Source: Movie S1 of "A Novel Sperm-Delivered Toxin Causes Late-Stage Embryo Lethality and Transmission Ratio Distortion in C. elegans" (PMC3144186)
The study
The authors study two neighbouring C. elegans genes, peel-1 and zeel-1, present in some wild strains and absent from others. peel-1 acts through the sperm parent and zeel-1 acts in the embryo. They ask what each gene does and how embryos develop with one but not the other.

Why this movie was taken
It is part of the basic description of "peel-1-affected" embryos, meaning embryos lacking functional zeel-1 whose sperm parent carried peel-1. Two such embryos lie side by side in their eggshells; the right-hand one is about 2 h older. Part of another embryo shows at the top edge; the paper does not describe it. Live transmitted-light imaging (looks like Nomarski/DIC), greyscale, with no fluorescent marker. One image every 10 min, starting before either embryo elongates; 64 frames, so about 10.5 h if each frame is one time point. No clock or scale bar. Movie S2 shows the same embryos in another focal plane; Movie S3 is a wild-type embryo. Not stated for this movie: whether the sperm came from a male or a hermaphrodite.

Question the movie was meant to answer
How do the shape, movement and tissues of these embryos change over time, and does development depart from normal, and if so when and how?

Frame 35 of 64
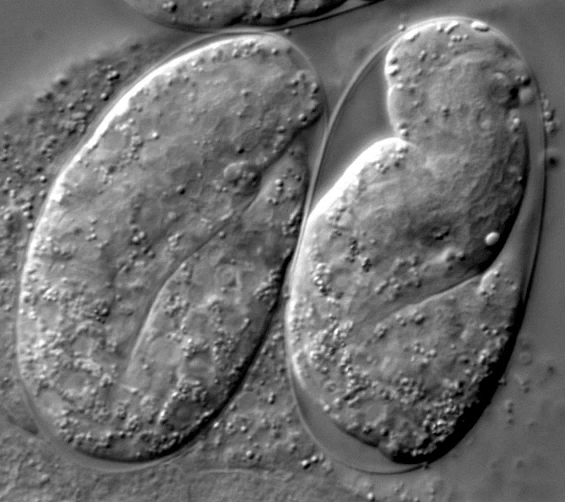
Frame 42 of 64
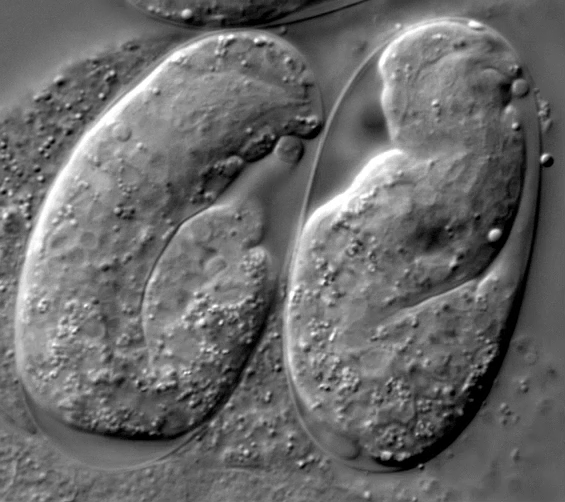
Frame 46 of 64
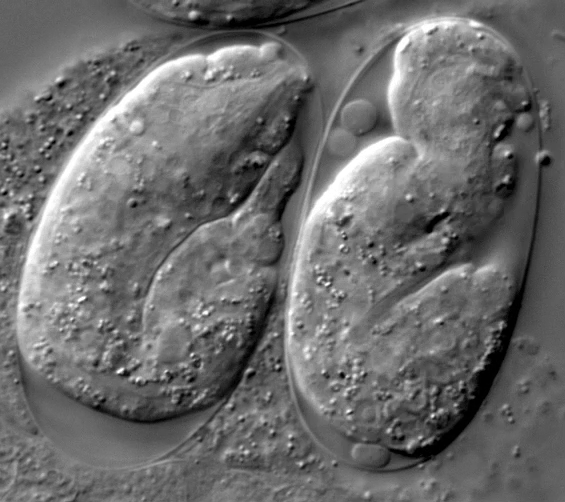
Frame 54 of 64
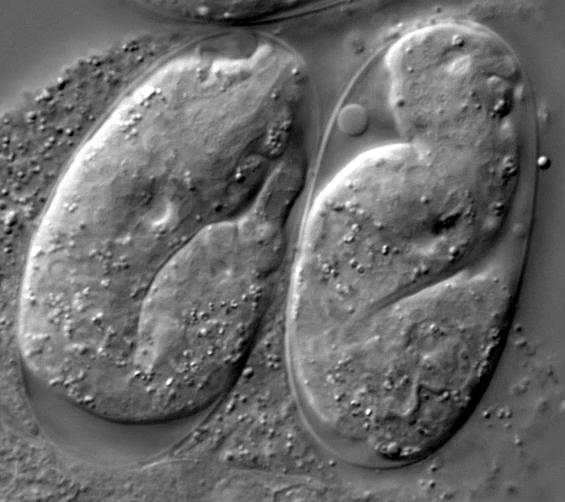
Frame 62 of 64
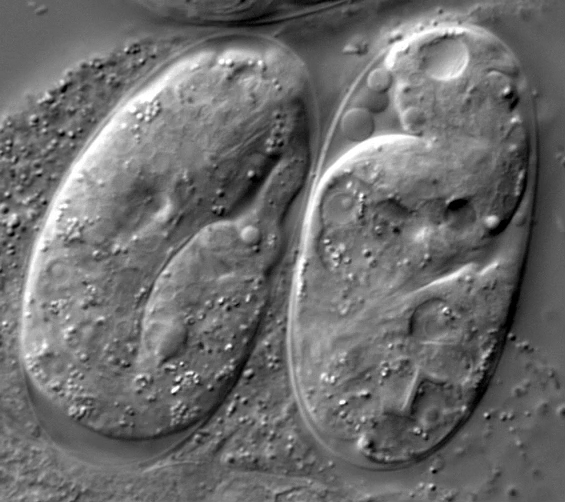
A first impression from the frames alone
A cavity opens at a similar anatomical position in both embryos, at a similar delay after comma stage. Seen: a dark hollow appears in the older trunk from about frame 33, stays in place, and becomes a round vacuole by frames 62-64. A crater in the younger trunk is obvious by frames 53-54 and is a sharp-rimmed vacuole by frame 64. Both lie roughly behind the pharynx, near the inner end or edge of the ventral fold. The notes report Movie S2 vacuoles from about frame 29 in the older embryo and frame 43 in the younger, so the delay after comma is several hours in each. The notes treat these as general dying or swelling cells. A repeated position suggests one identifiable cell or organ. Known: the excretory cell sits ventrally near the back of the pharynx, and excretory failure makes fluid cavities. Inference only, because cell identity is not visible.

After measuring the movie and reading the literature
Excretory cell swelling in dying embryos, already reported
In both of the two poisoned worm embryos filmed, round holes open behind the throat beside the ventral fold within about two hours of reaching the 2-fold stage; the source paper already describes and pictures this as swelling of the excretory cell.

The test that would settle identity, an excretory-lumen marker, cannot be run on these unlabelled movies. What can be shown is limited to two affected embryos and one wild type.

Embryos that receive sperm-supplied PEEL-1 without the antidote arrest at the 2-fold stage and deteriorate. The first reader noticed a hollow behind the pharynx beside the ventral cleft in each embryo, after a similar delay, and suggested one identifiable cell, possibly the excretory cell.

The cavities are real, in 2 of 2 embryos. Movie S1 shows mostly a dark smudge or crater; the second plane is decisive. In the older embryo a hollow appears at S2 frame 29, and a sharp sphere at 30 grows until about 34. In the younger, pits at 43 become at least two spheres at 44. S2 runs one frame ahead of S1. Allowing for that, the delay from 2-fold, staged by eye, is about 1.5 to 2 h in each, and from comma 3.3-3.7 versus 2.8-3.2 h. The older embryo changes shape just as its cavity appears, so its true onset could be earlier. The single wild-type embryo shows no persistent vacuole in any frame from 28 to 63, though it moves and has one plane.

One part of the description fails. In older S1 the early hollow and the late round vacuole are about 41 pixels apart and follow different time courses, and a third view in S2 lies about 45 pixels from the late one. There are several cavities or lobes. Some of what S1 shows is probably blur from the other plane. My disc detector was poor: background and wild type scored nearly as high as real vacuoles, and one obvious vacuole was missed.

The interpretation is supported, but it belongs to the authors. They state that the lumen of the excretory cell distends to form large vacuoles, citing Figure 4D and Movies S1-S2. Figure 4D arrows one, in what by eye is a mirrored view of this older embryo. Figure S8 labels the same distension after heat-shock peel-1. The movie captions omit the vacuoles, which explains why it looked new.

Nearby work makes it ordinary: this canal can form serial cysts in embryos, and pigv-1 embryos combine canal cysts with rupture. PEEL-1 with PMPL-1 swells cultured cells as a cation channel; whether that fills this lumen is untested here.

What remains is small: several cavities in both embryos, and an apparent collapse and regrowth in one of two, which movement through focus could produce.

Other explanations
1. Necrotic swelling of neighbouring neurons, muscle or epidermis: about 0.08 for the main cavities; plausible for others, such as the head vacuole in 1 of 2 embryos (S1 54-64). FOR: PEEL-1 causes vacuoles in many tissues and swells cultured cells. AGAINST: similar ventral position in 2 of 2.
2. Gut lumen or fluid between detached tissues: about 0.04. Angular outlines in the older posterior trunk at 56-64 may be gut but are separate. AGAINST: smooth spheres by the cleft and pharynx.
3. Focus artefact: rejected as the whole explanation (sharp rims, growth, two planes); accepted for part of the S1 smudge and crater, and possible for the exact onset in the older embryo.

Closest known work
PMC3144186 (source; opened by passages, Figs 4, 5, 8, S8): same embryos, cavity, cell identity and comparable delay. Left over: several cavities and changing shape over time, not described in the passages read.
PMC4373761 (opened, passages): pigv-1 embryos arrest in elongation with excretory canal cysts and ruptures; different cause.
PMC7557474 (opened, passages): canal cell is born ventrally near the pharynx; cysts can form in embryos, nearly instantly and in series.
PMC12136403 (opened, passages): PEEL-1 with PMPL-1 forms a cation channel and swells HEK293T cells; calls the embryo vacuoles necrotic; no excretory passage returned.
PMC8551626, PMC4970718: seen only as search results.

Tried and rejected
Disc-template detection: too little contrast over granules, and it missed a visible case, so its absences are not used. Fixed-position contrast traces: usable after frame 29 only. 'One cavity stays in place and becomes round' in older S1: rejected, 41 px apart. Same-number comparison of S1 and S2: rejected, one-frame offset. Unmirrored rotation of S1 onto Fig 4D: no match; the mirrored one matches by eye. Position in body coordinates was not measured, because both embryos distort and only two planes exist; 'similar position' is by eye.

